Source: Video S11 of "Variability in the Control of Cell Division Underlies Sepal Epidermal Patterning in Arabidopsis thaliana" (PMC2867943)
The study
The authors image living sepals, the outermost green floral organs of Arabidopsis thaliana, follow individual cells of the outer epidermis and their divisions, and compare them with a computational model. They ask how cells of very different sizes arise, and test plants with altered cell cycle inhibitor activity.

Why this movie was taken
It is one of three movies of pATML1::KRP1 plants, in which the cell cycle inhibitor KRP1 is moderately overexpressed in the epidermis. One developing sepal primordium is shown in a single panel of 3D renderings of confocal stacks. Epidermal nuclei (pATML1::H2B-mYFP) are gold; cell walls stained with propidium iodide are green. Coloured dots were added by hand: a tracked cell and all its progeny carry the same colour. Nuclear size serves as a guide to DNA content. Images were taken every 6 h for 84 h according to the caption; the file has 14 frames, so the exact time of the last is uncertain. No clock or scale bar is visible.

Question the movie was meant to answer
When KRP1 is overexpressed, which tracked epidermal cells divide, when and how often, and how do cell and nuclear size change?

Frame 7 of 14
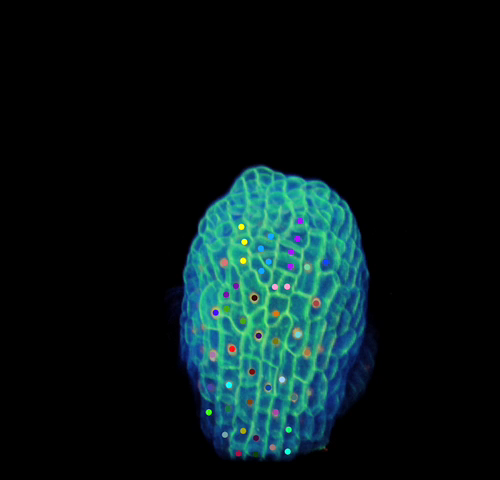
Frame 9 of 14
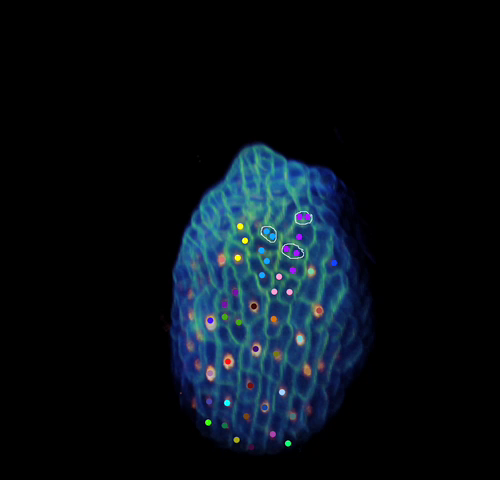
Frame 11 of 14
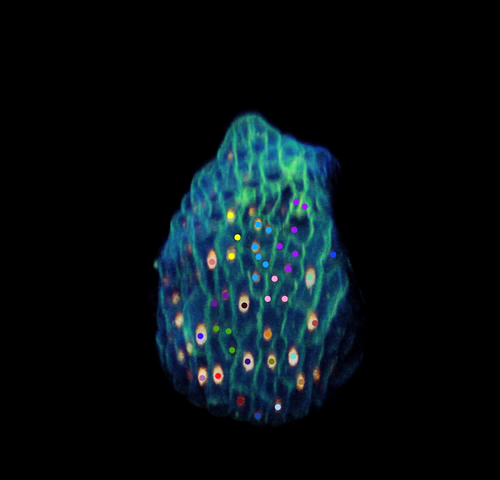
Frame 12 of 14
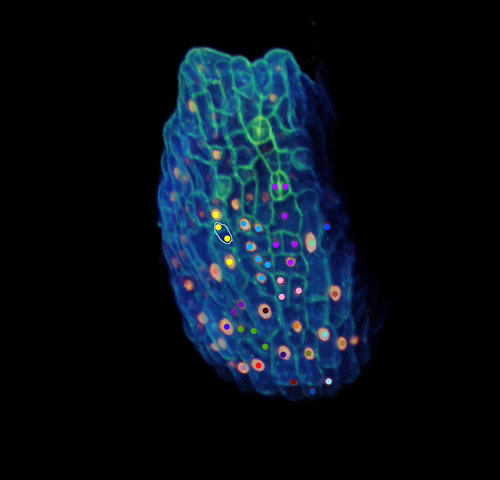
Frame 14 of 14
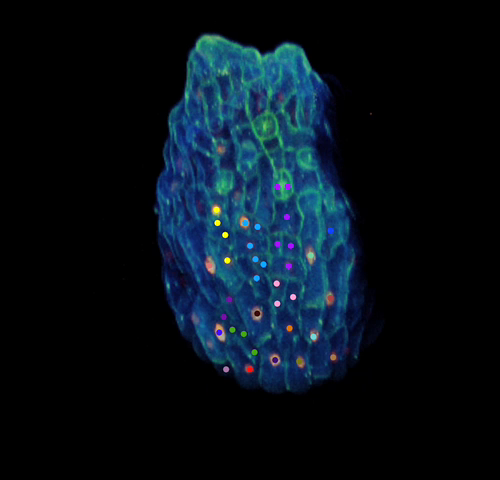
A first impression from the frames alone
The cell that will divide has the least visible nucleus of its lineage one to two frames beforehand. In frames 10 and 11 the apical and basal cells of this three-cell lineage have clear H2B haloes beyond their dots, while the middle cell has none. The middle cell alone divides by frame 12; the haloed relatives do not divide through frame 14. The nuclear difference therefore precedes the fate difference by about 6-12 h. It is also slightly paradoxical: a cell close to mitosis should be in G2 with a relatively large nucleus. The relatives may already have passed beyond 4C, or the divider may have spent a long time in G1 and then crossed S and G2 quickly. Absence of a halo is not sufficient, since other halo-free cells (such as the three-cell lineage on the mid-sepal side) do not divide. This is one case.

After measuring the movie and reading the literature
Smallest-looking nucleus before one division, not a rule
In one group of three related sepal cells, the only cell that went on to divide showed no nucleus beyond its tracking dot 6-12 hours earlier, but this held in only 3 of 11 comparisons between related cells (one of those a near-tie), so it does not predict division and is probably a small cell beside relatives with bigger nuclei.

Two tests came out against a general claim, and one decisive test cannot be run. The divider had the lowest ring signal in 3 of 11 sibling comparisons, about what chance would give. The haloed relatives did not keep enlarging. Nuclear volume and DNA content need unannotated stacks, which are not available here.

The sepal epidermis is built by cells that keep dividing or stop and copy their DNA without dividing. In KRP1 plants more cells stop early. The first reader noticed that in one three-cell lineage the cell that later divided was the one whose nucleus could not be seen around its tracking dot.

That picture is correct for this 1 lineage. In frames 10 and 11 the middle cell gives ring values of 13 and 3, close to or within the background range, while its relatives give 63-113 and 74-76 (views). It divides by frame 12 and its daughters also stay low. The relatives do not divide by frame 14. But the dot covers the nucleus, so small, dim and hidden look alike.

The pattern does not repeat as a rule. In this movie it holds in 3 of 8 events, one by a single unit, and most early events have weak signal. In Video S10 it holds in 0 of 3 pairs. Cells about to divide there ranked from 4th to 22nd in nuclear area among 23-26 tracked cells, although touching nuclei may inflate some. In Video S9, 2 of 2 dividing cells were bright beforehand; reporter fading came after division and was clear only for one pair by frame 9.

The most plausible account, at about 50%, is a small cell next to relatives with larger nuclei. In frame 10 the bottom relative matches non-dividing neighbours in area, and the top one matches three non-dividing blue siblings. Calling them endoreduplicating is inference: their area falls from 148 to 125 and from 198 to 109 by frame 14, partly because the reporter fades. A hidden nucleus of normal size remains a serious rival at about 25%. A long G1 with a quick G2, as the first reader suggested, cannot be tested at 6 h.

The source paper states the general principle. Its KRP1 figures show no such sibling comparison, and Figure S1 shows small stomatal-lineage cells dividing. Meyer et al. 2017 measured nuclei enlarging before division, which argues against a truly small pre-mitotic nucleus. A shared promoter of reporter and KRP1 allows a dosage idea, but KRP1 was not measured. What remains is one accurately seen case of low interest.

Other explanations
1. Nucleus hidden by the dot, deeper, or weakly rendered, of ordinary pre-division size (about 25%). For: 6-7 px dot, volume rendering, no raw stack for S11; published sizes say nuclei enlarge before division. Against: 2 of 2 haloed relatives in the same lineage are visible with the same dot, and absence lasts from frame 9. Untested, not excluded.
2. Low pATML1 activity: reporter and KRP1 share this promoter, so a dim cell may have less inhibitor (about 6%). For: shared promoter. Against: 2 of 2 S9 dividers were bright beforehand; fading followed division, clear in the brown pair (38, 47 against 113-142 in five neighbours, frame 9), but the violet pair was still 113, 98 in frame 9. Dim and small cannot be separated in S11.
3. Long G1, then quick S and G2 (about 6%). For: no visible enlargement up to the frame before. Against: 6 h sampling and the dot hide the step. Untested.
4. Chance ranking in a selected lineage (about 13%). For: divider lowest in 3 of 11, about what chance gives. Against: the yellow contrast itself is far above noise, so chance would concern its link to division, not its existence.

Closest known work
Nearest: PMC5333958, Meyer et al. 2017 (opened in passages). Same organ, cells tracked live; ATML1 above a threshold in G2 leads to endoreduplication, below it to division; nuclear area rises to about 35 square microns before division and drops to about 15 after. Differs: measures the ATML1 protein itself and nuclear area directly, not a pATML1::H2B reporter in a KRP1 plant. It speaks against a truly small nucleus just before mitosis.
PMC2867943 (source; opened in passages): the general link between nuclear size, endoreduplication and no division. Differs: no nuclear comparison of siblings before division found.
PMC5118908, PMC5605191 (abstract openings only): endoreduplication and cell size.
Left as new: one KRP1 lineage in which the only divider had the least visible nucleus. No new rule.

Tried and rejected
Sibling rule: 3 of 11 events, rejected as a predictor (my first draft left out blue 4-5, blue 5-6 and pink 7-8, all against it). Population rank in S10 frames 4-6: dividers from 4th to 22nd. Continued enlargement of the yellow relatives: not found, against my own reading. Prior dimness in S9: not found in 2 of 2 dividers. The first gold-area measure in S11 was zero for most cells before frame 10. Which yellow cell divided between frames 4 and 5 could not be fixed, so the middle cell's exact sister is unknown. A missing time point at 4-5: unresolved. Two searches on KRP dose found nothing closer.

